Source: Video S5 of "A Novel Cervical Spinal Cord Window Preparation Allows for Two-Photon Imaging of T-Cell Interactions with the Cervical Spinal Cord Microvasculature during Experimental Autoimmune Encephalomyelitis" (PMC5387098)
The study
The authors develop a surgical window over the neck (cervical) spinal cord of living, anaesthetised, ventilated mice, so that immune cells and small blood vessels can be filmed by two-photon microscopy during experimental autoimmune encephalomyelitis (EAE), a model of multiple sclerosis.

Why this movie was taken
It is an example of what the window allows one to follow. In vitro activated CD4+ T cells from 2D2 mice (T-cell receptor specific for the myelin antigen MOG) were injected through a carotid catheter into a mouse at EAE onset. Green: T cells expressing GFP. Blue/cyan: T cells dyed with CellTracker CMAC; the same detection channel also collects second harmonic signal from collagen fibres of the leptomeninges. Red/orange: vessel wall, labelled with anti-endoglin antibody (post-capillary venules). Single panel, 300 × 300 µm, depth 52–115 µm, 16 z-planes 4.2 µm apart; 61 frames over 20 min on the printed clock, about 20 s apart. Scale bar 30 µm.

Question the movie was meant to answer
How do the injected T cells behave in relation to the venule over time, and do individual cells differ?

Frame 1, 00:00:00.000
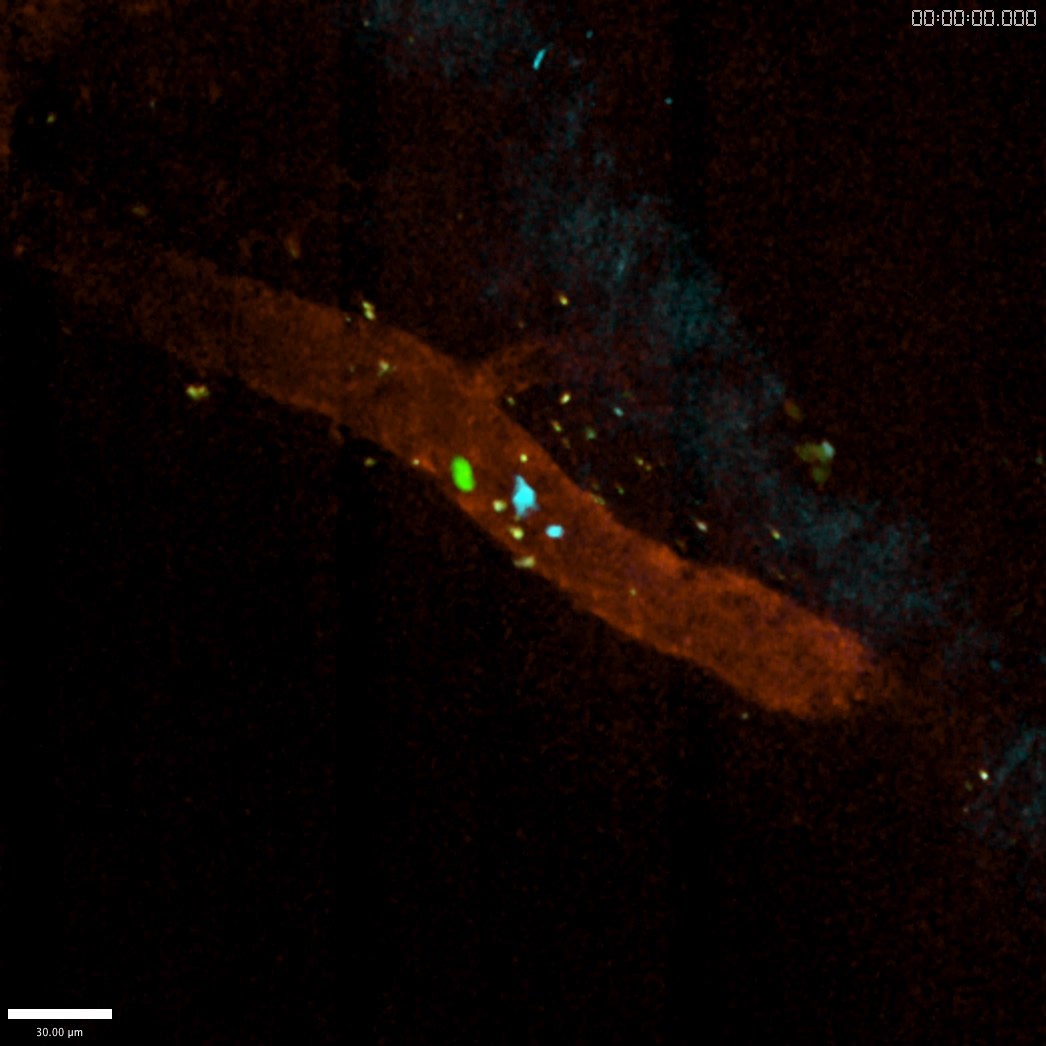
In EAE, circulating CD4+ T cells reach the spinal cord mainly through post-capillary venules, whose inflamed endothelium slows and captures them from flowing blood. Work on these vessels shows that α4β1 integrin binding VCAM-1 supports capture, while LFA-1 binding ICAM-1 and ICAM-2 supports polarization and crawling, often against flow, to sites where a cell may cross. The movie asks which of these steps each myelin-specific T cell takes: holding, crawling, detaching or crossing.

Here anti-endoglin outlines a venule about 30 µm wide, joined by a small side branch and running near leptomeningeal collagen, seen by its second harmonic signal. Three T-cell signals lie within its outline. The GFP cell is smooth and elongated, about 10 µm long, while the larger CMAC-labelled cell has pointed extensions that suggest an active cytoskeleton. The smaller CMAC body, about 5 µm across, could be a compact cell, a partly sampled one or a fragment. Cells carried freely by blood would pass too fast to be imaged this sharply, so these are probably already adherent, but if the view is a projection through depth, it cannot separate luminal from perivascular cells. The small specks emitting in several channels, inside and outside the outline, are probably autofluorescent material rather than T cells.

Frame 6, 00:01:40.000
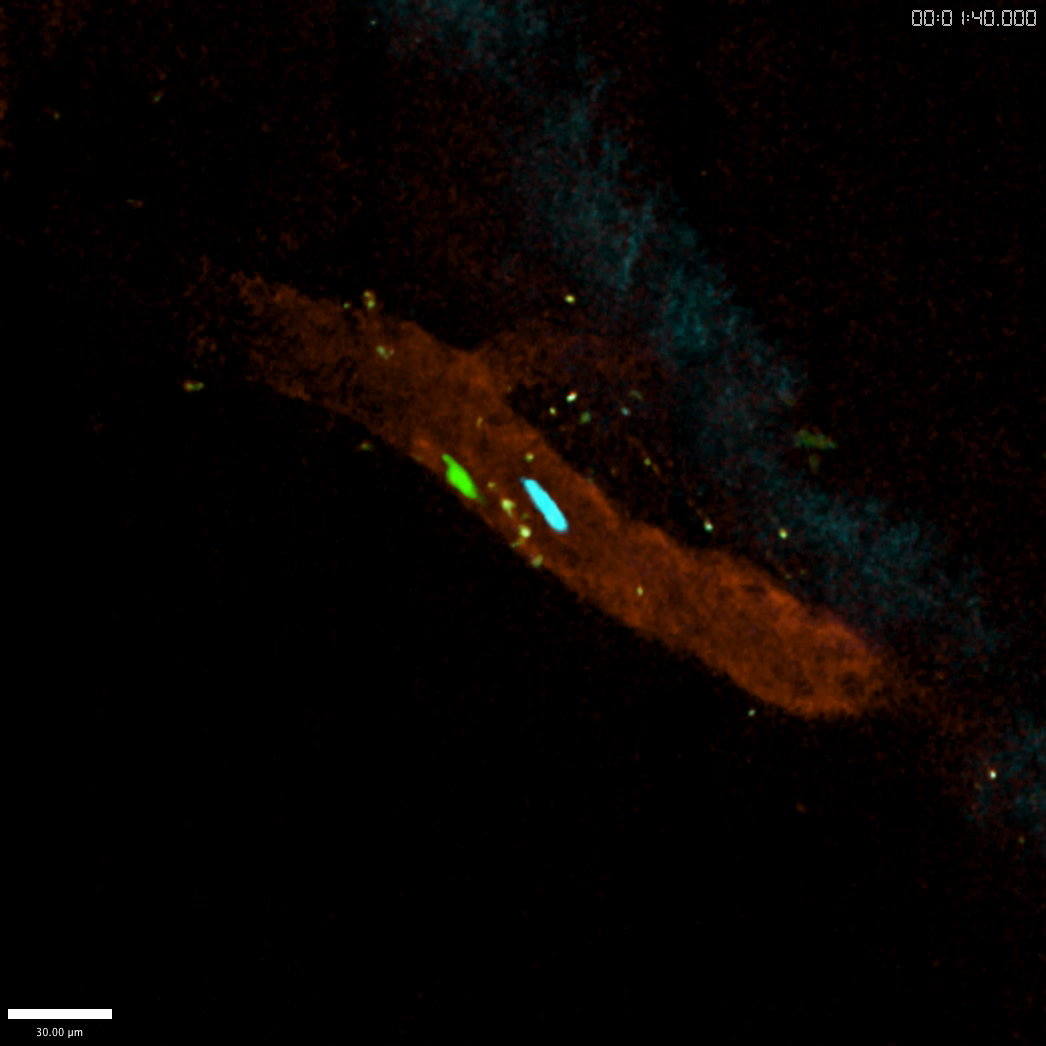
Both T cells hold on to the venule and remodel their shape rather than travel, as expected of cells that have arrested and are polarizing or probing the endothelium. The GFP cell changes from a smooth oval to a tapered form about 13 µm long, lying along the venule's edge with only a few micrometres of net movement. The CMAC cell changes more: it loses its pointed extensions, rounds up in part, then stretches to almost 20 µm along the vessel axis. Actin-driven protrusion and integrin adhesion probably underlie this, although flow could also draw out a tethered cell, and the tissue jerks by about 2 µm as that longest form is recorded, which may exaggerate it. The flow direction is not visible.

The small CMAC body joins the larger one at 00:00:40, separates again, and is no longer distinct at the end. The long cell now spans nearly the region both occupied, so my earlier count of three T-cell signals may be two cells, one with a lobe linked by a thin or unsampled bridge. A second, even smaller CMAC body touches the GFP cell at 00:00:20 only. It is too small for a T cell, so fragments shed by dyed cells are also possible sources of these bodies. Neither cell has clearly crossed the wall.

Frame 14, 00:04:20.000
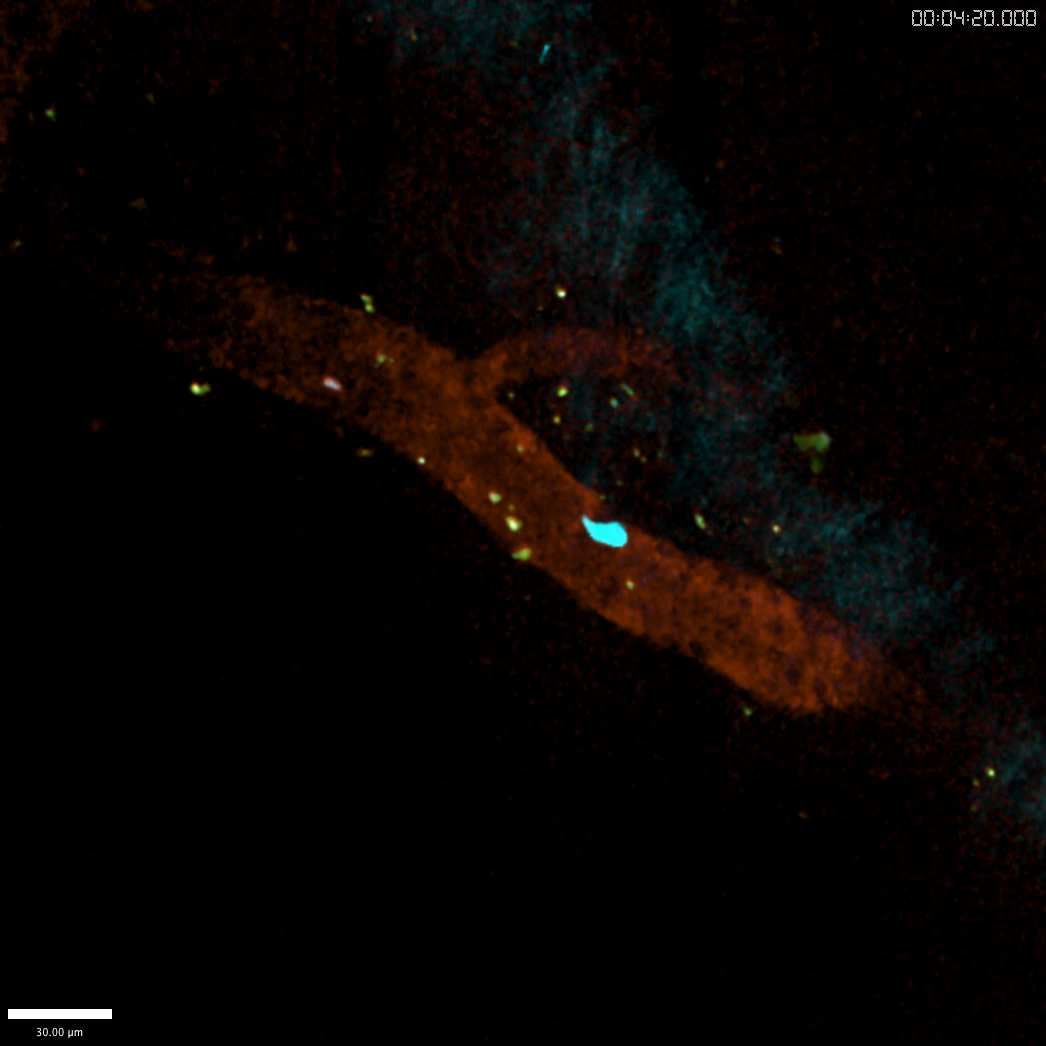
The two T cells now part ways: the CMAC cell crawls along the venule, while the GFP cell loses its hold and probably detaches. The CMAC cell covers about 23 µm in 160 s (roughly 9 µm/min), moving away from the branch junction to the wall facing the collagen and alternating between compact and stretched forms. That steady, shape-changing progress fits integrin-based crawling. It stays a single body, which favours my two-cell count.

The GFP cell first advances about 10 µm in the same direction, then shortens and rounds up with a thin tail toward the junction at 00:03:00, slips back that way by about 12 µm within 20 s, and is gone by 00:03:40. Rounding around that jump suggests its adhesions weakened and blood carried it off, although moving out of the sampled depth could also hide it. If flow took it, blood runs toward the junction, as expected if the side branch is a tributary, and the CMAC cell is crawling upstream. Neither cell visibly crosses the wall.

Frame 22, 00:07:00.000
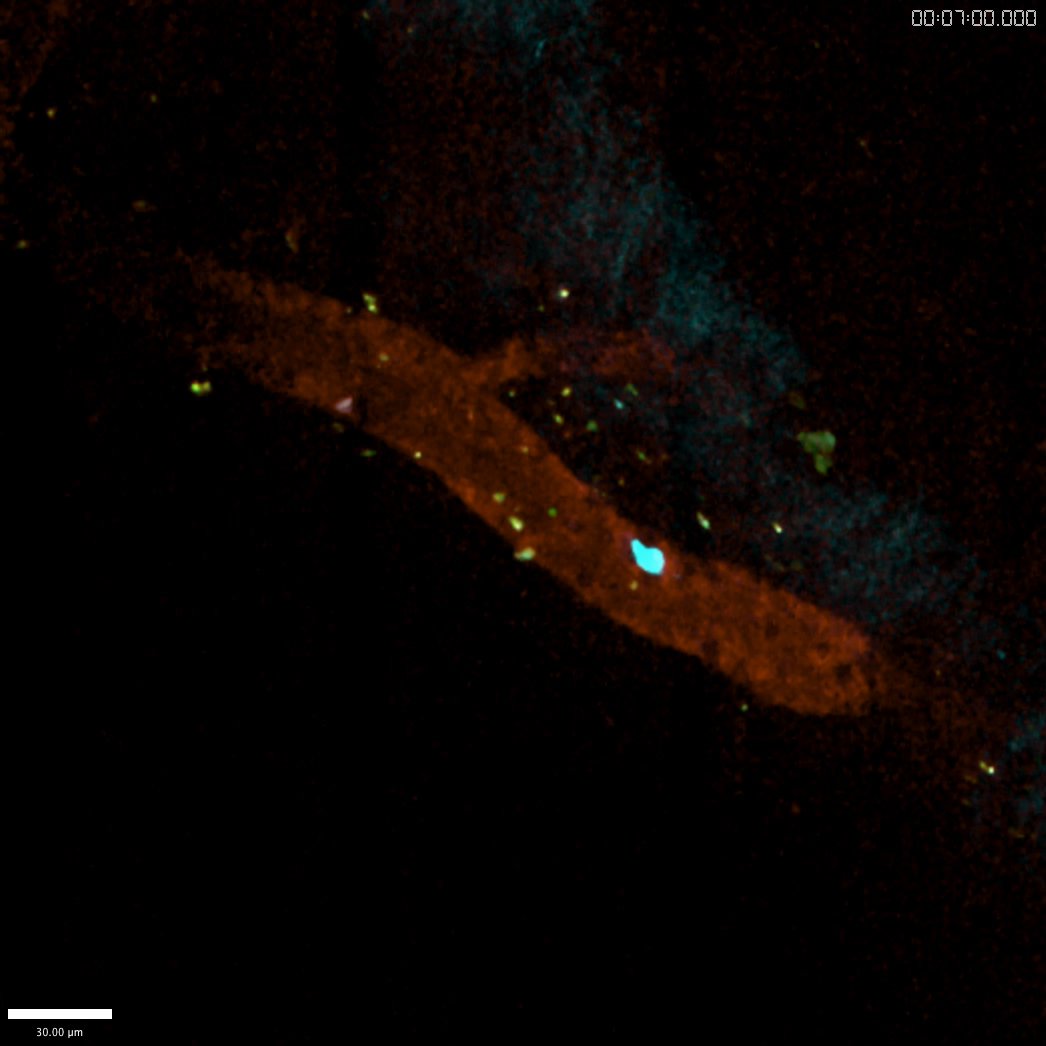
The CMAC T cell keeps crawling along the wall facing the collagen, still away from the junction but more slowly: about 13 µm in 160 s (roughly 5 µm/min, down from 9). It pauses to probe as it goes. From a tapered form it puts out a lobe across the vessel, is T-shaped at 00:05:20, bends, realigns with the axis by 00:06:00 and ends compact. Actin probably pushes out competing protrusions until one wins, while integrins hold the cell. Its blunt front and narrow end toward the junction suggest a leading edge and uropod, though flow toward the junction could also draw out that tail. It stays within the endoglin outline, with no visible crossing.

The GFP cell does not return, which supports loss from the wall over a brief depth shift.

Beyond the junction, a 5 µm body emitting in several channels, absent at the start and bright since 00:02:40, moves about 6 µm toward the opposite wall while nearby specks stay put. Its late arrival and its movement set it apart from the static specks; it may be a host leukocyte carrying label.

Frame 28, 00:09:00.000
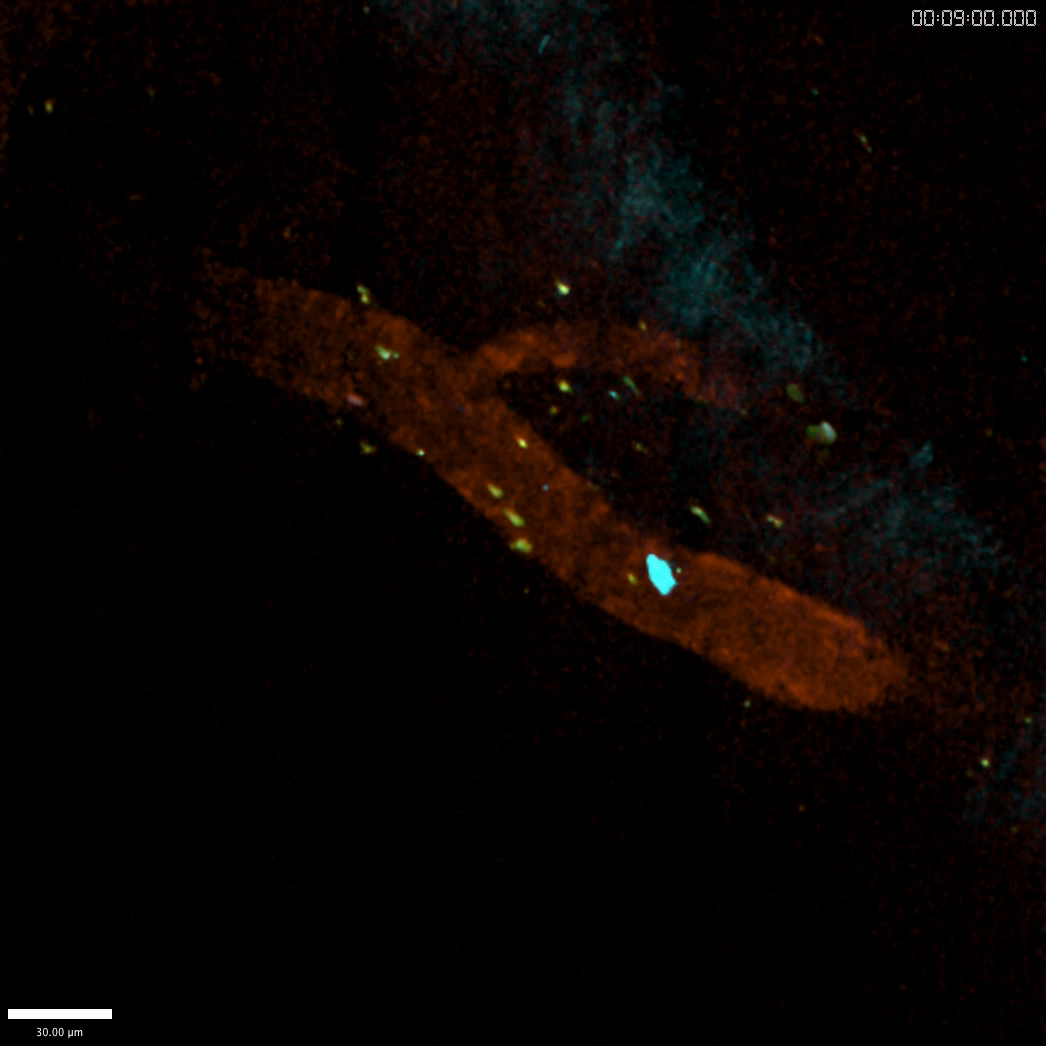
The CMAC T cell stays attached but advances in stops and starts, pausing to re-form its front before moving on. Measured against a neighbouring static speck, it stays nearly in place until 00:07:40 while it broadens and then realigns with the vessel. It stretches to about 15 µm by 00:08:00, with a blunt front and a narrow rear toward the junction, and gains about 8 µm by 00:08:40. It then shortens and tilts across the axis with little further gain. Net speed is about 4 µm/min, against 5 before. The cycle suggests actin-driven extension followed by contraction and release of integrin contacts at the rear. Slowing could precede crossing, but the cell remains within the endoglin outline.

At 00:08:40 a second CMAC body, about 7 µm long, lies just ahead of the cell near the wall facing the collagen, and it is gone by 00:09:00. It is probably another T cell briefly touching the endothelium, or a shed fragment; a protrusion joined outside the sampled depth is also possible. The GFP cell remains absent.

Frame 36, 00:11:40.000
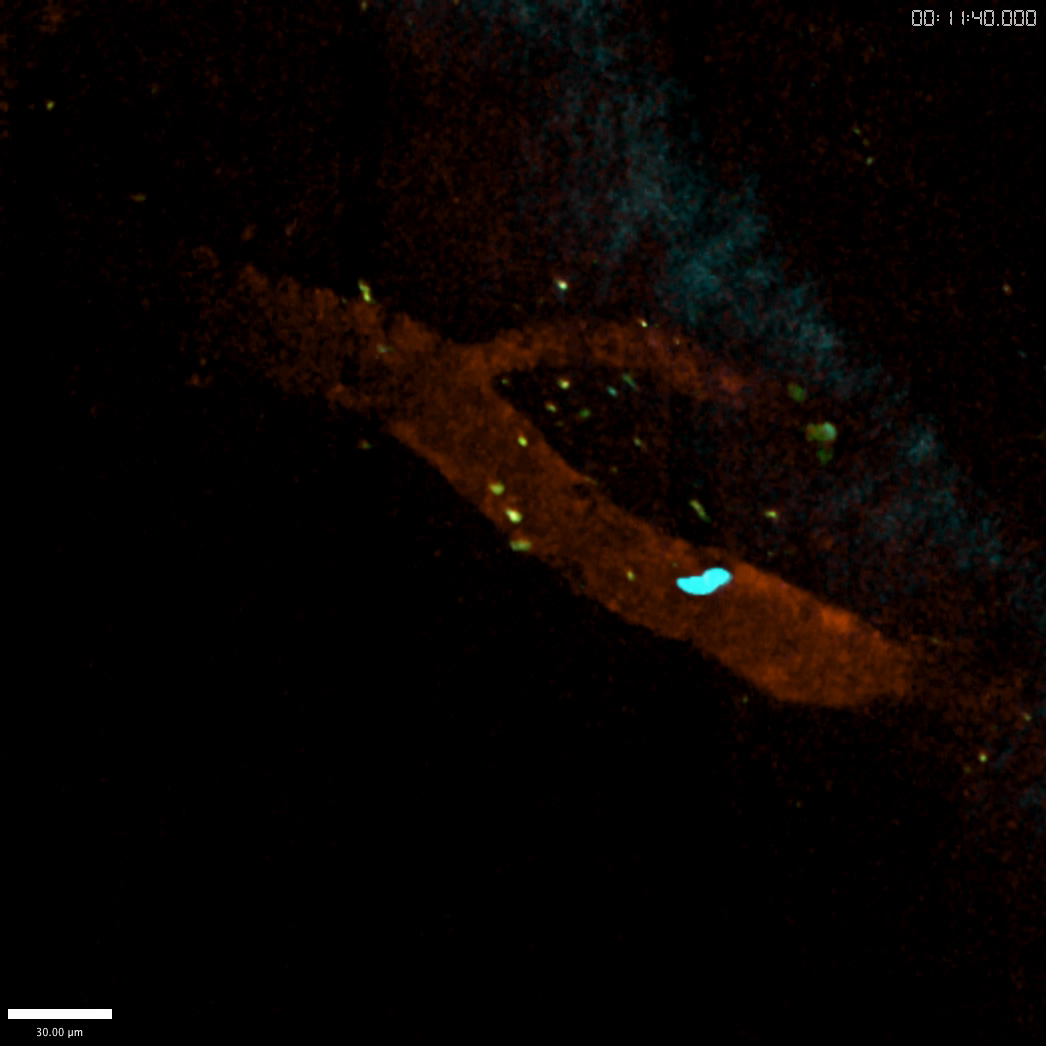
The CMAC T cell keeps crawling away from the junction, while a second CMAC body moves along the wall the opposite way and is lost, so cells differ in how long they hold on. The crawler advances about 13 µm in 160 s (roughly 5 µm/min), so its earlier slowing was a pause and not evident preparation to cross. At 00:09:20 it pushes out a forward lobe and then elongates behind it, as expected if actin extends the front before the rear releases. By 00:11:40 its front bends toward the wall facing the collagen, still inside the endoglin outline.

The second body is visible from 00:09:40 to 00:10:20. It starts about 27 µm ahead of the crawler, is round and about 6 µm across at 00:10:00, and by 00:10:20 is about 12 µm long and almost touching the crawler, having moved toward the junction by about 3 and then 9 µm. It is gone by 00:10:40. The crawler gains no obvious size, so merging is unlikely. If this is one body, its final size favours a T cell over a fragment, probably weakly bound and sliding or rolling before release, though departure from the sampled depth would look the same. Its quickening shift modestly supports flow toward the junction, and thus upstream crawling.

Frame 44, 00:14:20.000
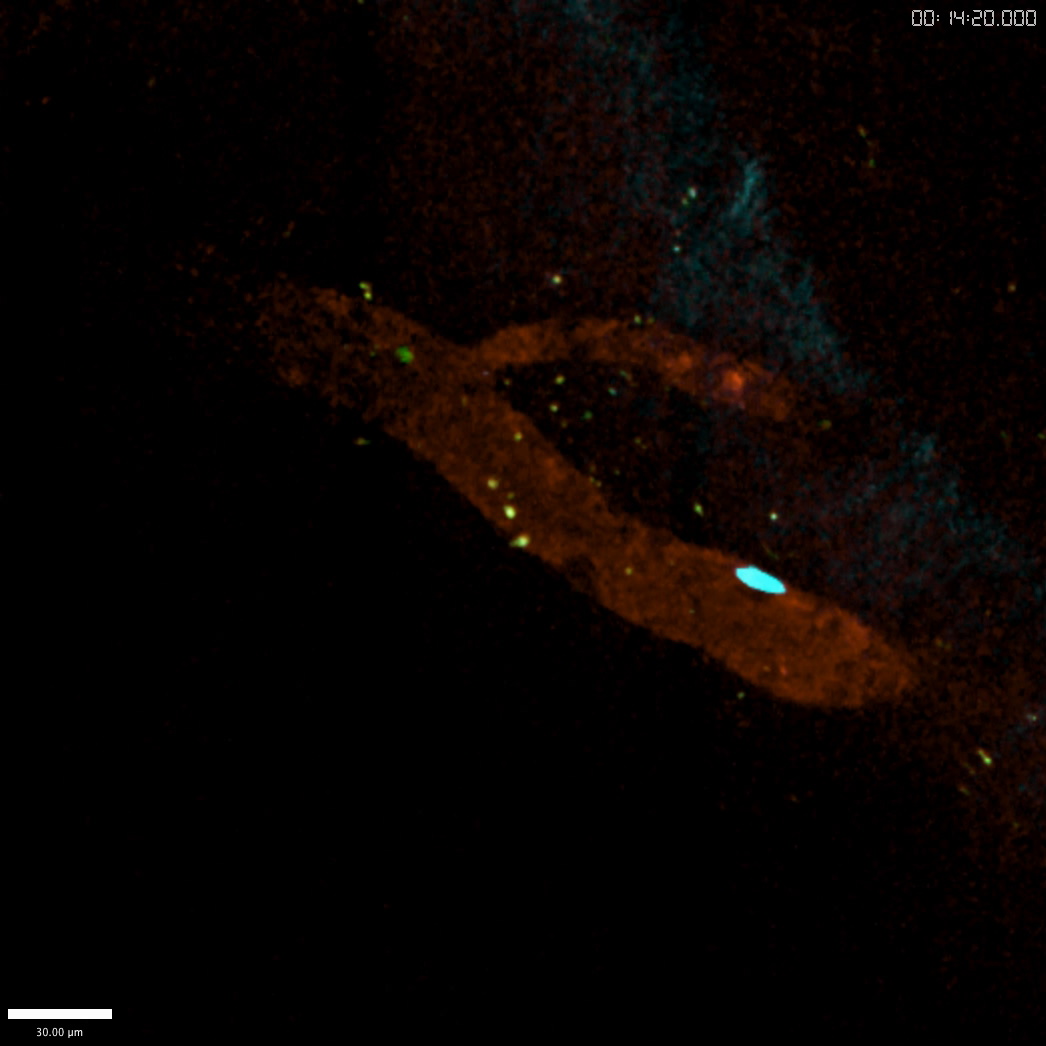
A second GFP event repeats the first: a T cell holds briefly at the junction, loses its grip and slips away, while the CMAC cell keeps crawling. The GFP cell appears at 00:13:00, elongated to about 12 µm beside the fork, and shortens in place by 00:13:20. At 00:13:40 GFP shows twice, dimly at the old site and brightly about 15 µm farther along the trunk beyond the junction. Each image combines planes scanned one after another, so one cell jumping partway through the scan probably left both signals, though two cells briefly side by side is possible. By 00:14:00 only the far one remains, now round and scarcely moved. A hop of about 15 µm within 20 s followed by a hold suggests release and recapture under flow, since it is far faster than the crawl seen here. By 00:14:20 the cell is much dimmer, probably leaving the sampled depth. Its identity with the first GFP cell cannot be tested.

Both GFP displacements point the same way, as does that of the second CMAC body, strengthening the case that blood drains through the junction and the CMAC cell crawls upstream. That cell gains about 16 µm (roughly 6 µm/min), with a short pause near 00:13:00, and now lies spindle-shaped along the wall facing the collagen. It reaches the edge of the endoglin outline but has not visibly crossed.

